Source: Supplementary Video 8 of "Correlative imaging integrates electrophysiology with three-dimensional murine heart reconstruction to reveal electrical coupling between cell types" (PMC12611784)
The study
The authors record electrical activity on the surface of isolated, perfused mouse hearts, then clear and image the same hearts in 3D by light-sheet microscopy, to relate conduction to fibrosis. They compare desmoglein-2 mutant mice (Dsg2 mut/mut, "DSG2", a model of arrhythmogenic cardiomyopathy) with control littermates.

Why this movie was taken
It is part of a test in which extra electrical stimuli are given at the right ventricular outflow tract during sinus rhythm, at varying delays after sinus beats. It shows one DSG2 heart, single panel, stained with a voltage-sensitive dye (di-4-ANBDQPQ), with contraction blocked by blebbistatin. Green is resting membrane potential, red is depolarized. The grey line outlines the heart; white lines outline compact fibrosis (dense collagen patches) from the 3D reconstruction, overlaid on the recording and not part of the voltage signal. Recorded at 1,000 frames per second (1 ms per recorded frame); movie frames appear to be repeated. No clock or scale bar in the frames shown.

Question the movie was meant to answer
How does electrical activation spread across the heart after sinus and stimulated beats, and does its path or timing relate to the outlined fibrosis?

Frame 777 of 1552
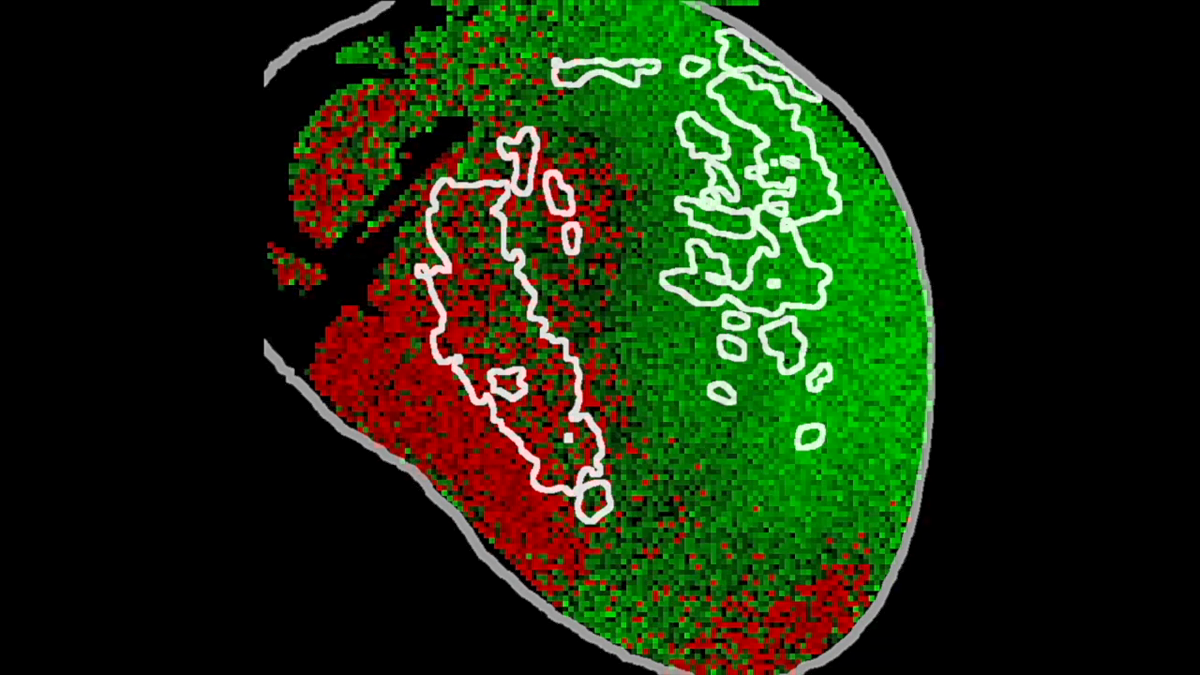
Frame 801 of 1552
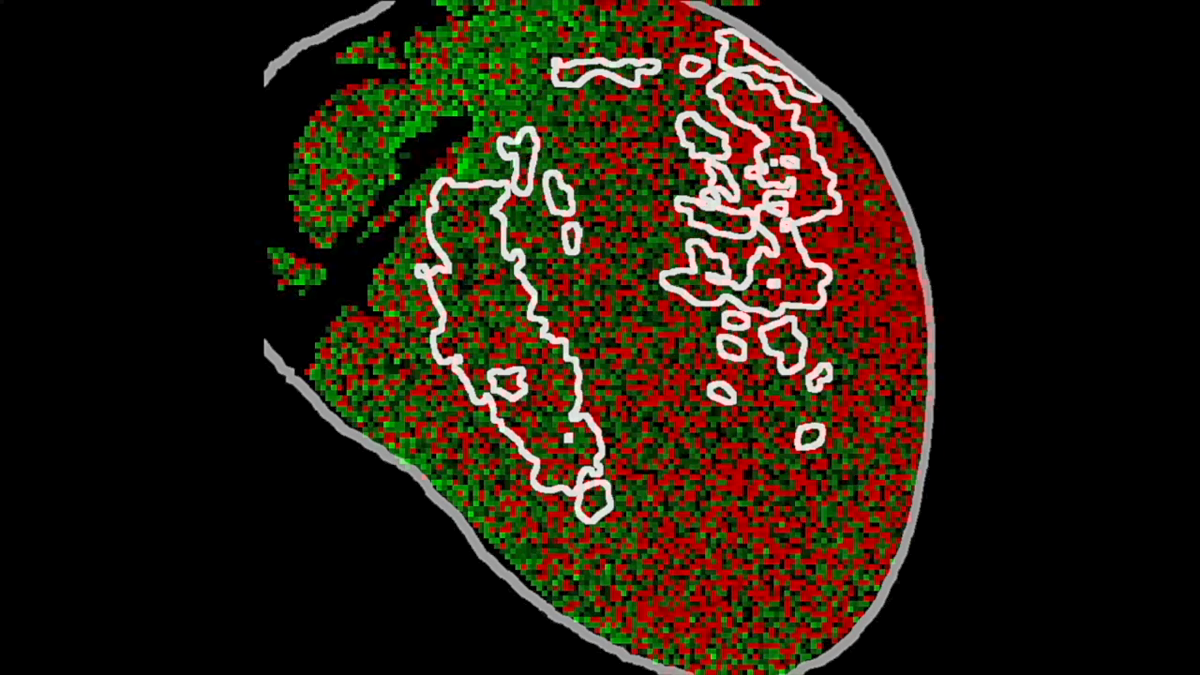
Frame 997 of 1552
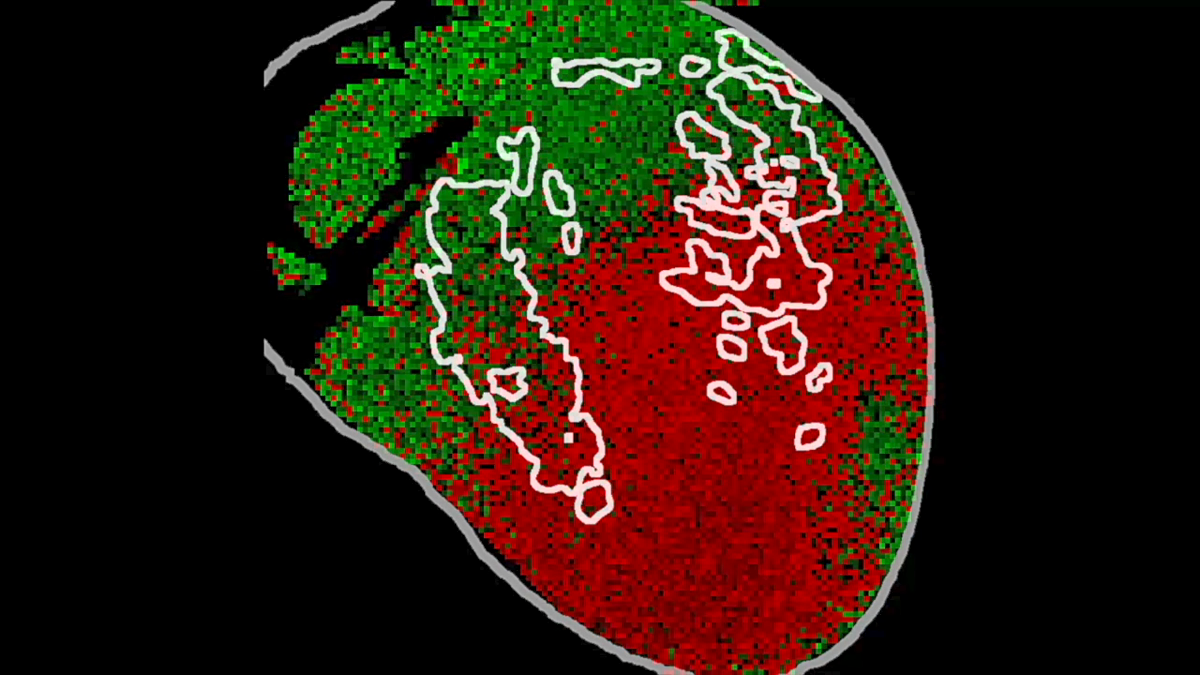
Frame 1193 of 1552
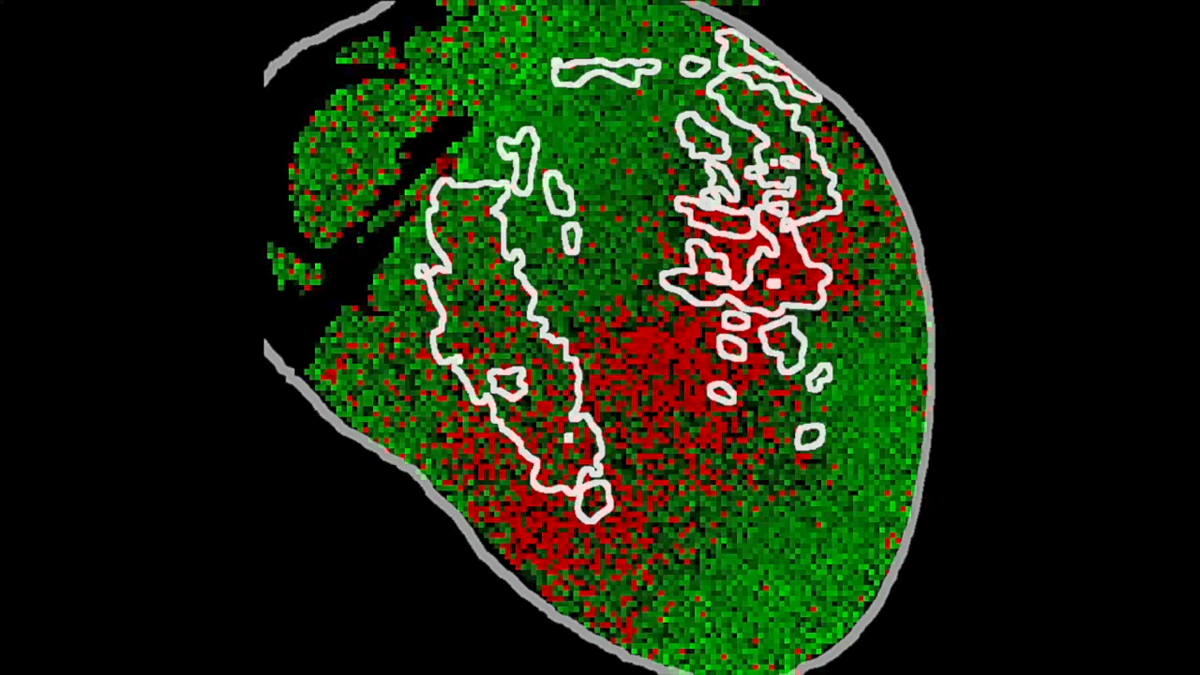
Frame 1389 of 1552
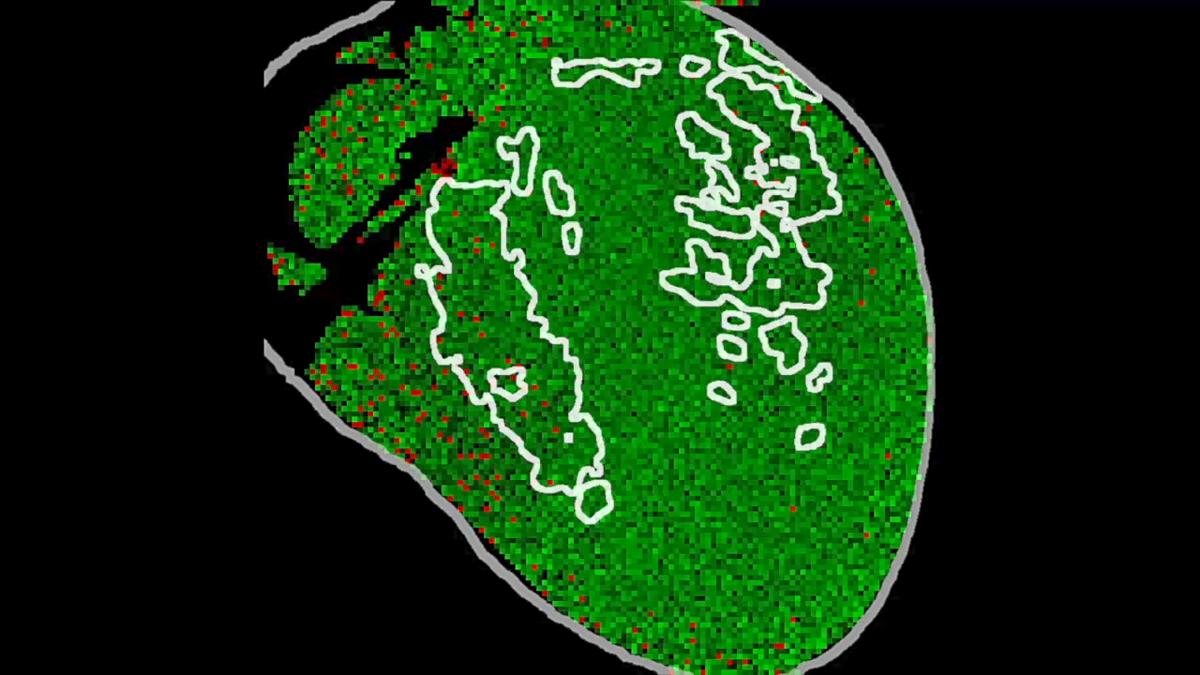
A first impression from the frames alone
One very early wave converts a sinus beat into self-sustained re-entry whose shared limb runs between the two scars. Seen: a weak basal wave about 35 ms after beat 3 fades in the central muscle but persists along both flanks (841-885). Muscle between the lower scars then fires, and activation climbs back to the base (929), with further central firings near 985, 1081, 1180 and 1291. The second beat, coupled at about 115 ms, ran down the same centre without block. Established: one-way block plus slow return is how figure-of-eight re-entry starts in infarcted hearts. Inference: the gap between the scars acts as a vulnerable central isthmus only at short coupling.

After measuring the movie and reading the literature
Early beat starts double-loop re-entry between two scars
In one scarred mouse heart, a stimulus 33 ms after a normal heartbeat fails to pass down the middle, creeps around both sides and returns up the muscle between two scars for five cycles; the paper already draws this, but the movie also shows the returning wave surfacing between the scars before the tissue separating it from the left side wave, and a last beat that fits the next scheduled stimulus.

In one scarred Dsg2-mutant heart, one outflow-tract stimulus falls 33 ms after a sinus beat. The stimulus at 112 ms had swept from base to apex without block. The early one barely captures: the base rises a small fraction of normal. The muscle between the long scar and the broken cluster stays at rest while slow waves creep down both flanks. About 30 ms later the lower part of that muscle fires, and activation climbs to the base and returns down the flanks.

This order holds in five of five cycles, 45-57 ms apart. A phase map finds opposite singularities, one along the long scar and one at the basal edge of the cluster, with some mixing of sign; there are none in the two reference beats tested. Figure-of-eight re-entry is well supported, but it is not new. Fig. 5a draws these waves with arrows, the text gives the 75-80 ms threshold, and the mechanism is known from infarcted dog hearts.

Two details remain. First, the lower gap activates before the tissue separating it from the left flank in five of five cycles, and in none of four reference beats. As a separate patch it is robust in cycles 3, 4 and 5 (11-12 of 12 settings), moderate in cycle 2 (9) and weak in cycle 1 (3). The lead is only 2-4 ms and the trough shallow. I infer a limb running through surviving strands in the long scar, or beneath it. Neither depth nor cause is tested, and a focal source is not excluded, since spread from the gap looks largely outward in cycles 3-5. Nor is the gap steadily slow: its upper transit falls from 15 to 1.5 ms, which argues against a fixed slow isthmus.

Second, the three beats at 268, 835-838 and 1402-1405 all begin at the base, evenly spaced by 567 frames, or 283.5 ms. Methods state fixed stimulus intervals. The tall last beat, unmarked in Fig. 5b, is therefore very probably the third stimulus, although no stimulus channel is shown. The left-flank wave had faded before it, but 6-9 ms is too short to say the run had already ended.

Video 9, one other heart, repeats the general pattern by eye; it cannot test the separate onset. No control-heart movie exists. That the gap is vulnerable only at short coupling rests here on two stimuli. The raw 1 kHz data with stimulus channel, and the reconstruction beneath the long scar, would settle both details.

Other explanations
1. Every central firing is a new stimulus: rejected. Basal stimuli fit 268, 835-838 and 1402; 0 of 5 central firings match. Under 3%.
2. Focal or Purkinje source in the lower gap, flank waves as bystanders. For: spread is largely outward in the 8 directions tested in cycles 3-5, and cycle 5 gap leads the lower-left flank (1297 against 1300). Against: flank activity bridges diastole, cycle 1 is nearly continuous with the left flank, singularities persist, and no sixth firing came before the basal beat at 1402 after the left wave faded. Not excluded: 15%.
3. Single loop around the long scar, right loop passive. For: left singularity is the most persistent; right flank is weak in cycles 3-4. Against: compact opposite singularity at the cluster. 30% that the right loop is not needed.
4. White outlines, smoothing or noise make the central patch. Against: closed mask, 12 settings, 0 of 4 reference beats, and amplitude-normalised times agree. Below 5%.
5. Hidden entry from the right, beneath the broken cluster, instead of from the left: not tested beyond distance; the left patch is nearest in most frames. 15%.

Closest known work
PMC12611784 (source, opened): same heart and frames; the double-loop path is drawn. Left over: the separate central onset and the last beat fitting the stimulus schedule.
PMC4593299 (opened): nearest independent paper. In 12 canine infarct experiments a premature stimulus gives one-way block, bifurcation, coalescence and return through a central isthmus, dependent on coupling interval. Same mechanism; differs in species, disease and electrode mapping.
PMC12575307 (opened): simulations of scar VT as paired counter-rotating loops, with paths under arch-shaped scars. Same topology; no experiment.
PMC8081459 (not opened, abstract only): one patient with a three-dimensional VT circuit; a lead only.

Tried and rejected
The first patch analysis was cut up by the white outlines; redone with the mask closed and over 12 settings. My earlier statement of a separate patch in four of five cycles depended on one threshold: cycle 2 fails at the lowest threshold and cycle 1 passes at one threshold. Template matching for stimuli in Video 9 was dominated by the tachycardia rhythm, about 117 frames per cycle, so nothing is claimed about how that run ends. Singularities near the masked valve region may be edge effects. Termination by block before the third stimulus is uncertain: the left wave fades at 1384-1390, only about 6-9 ms before the stimulus, and cycle 5 fired after a similar fade.

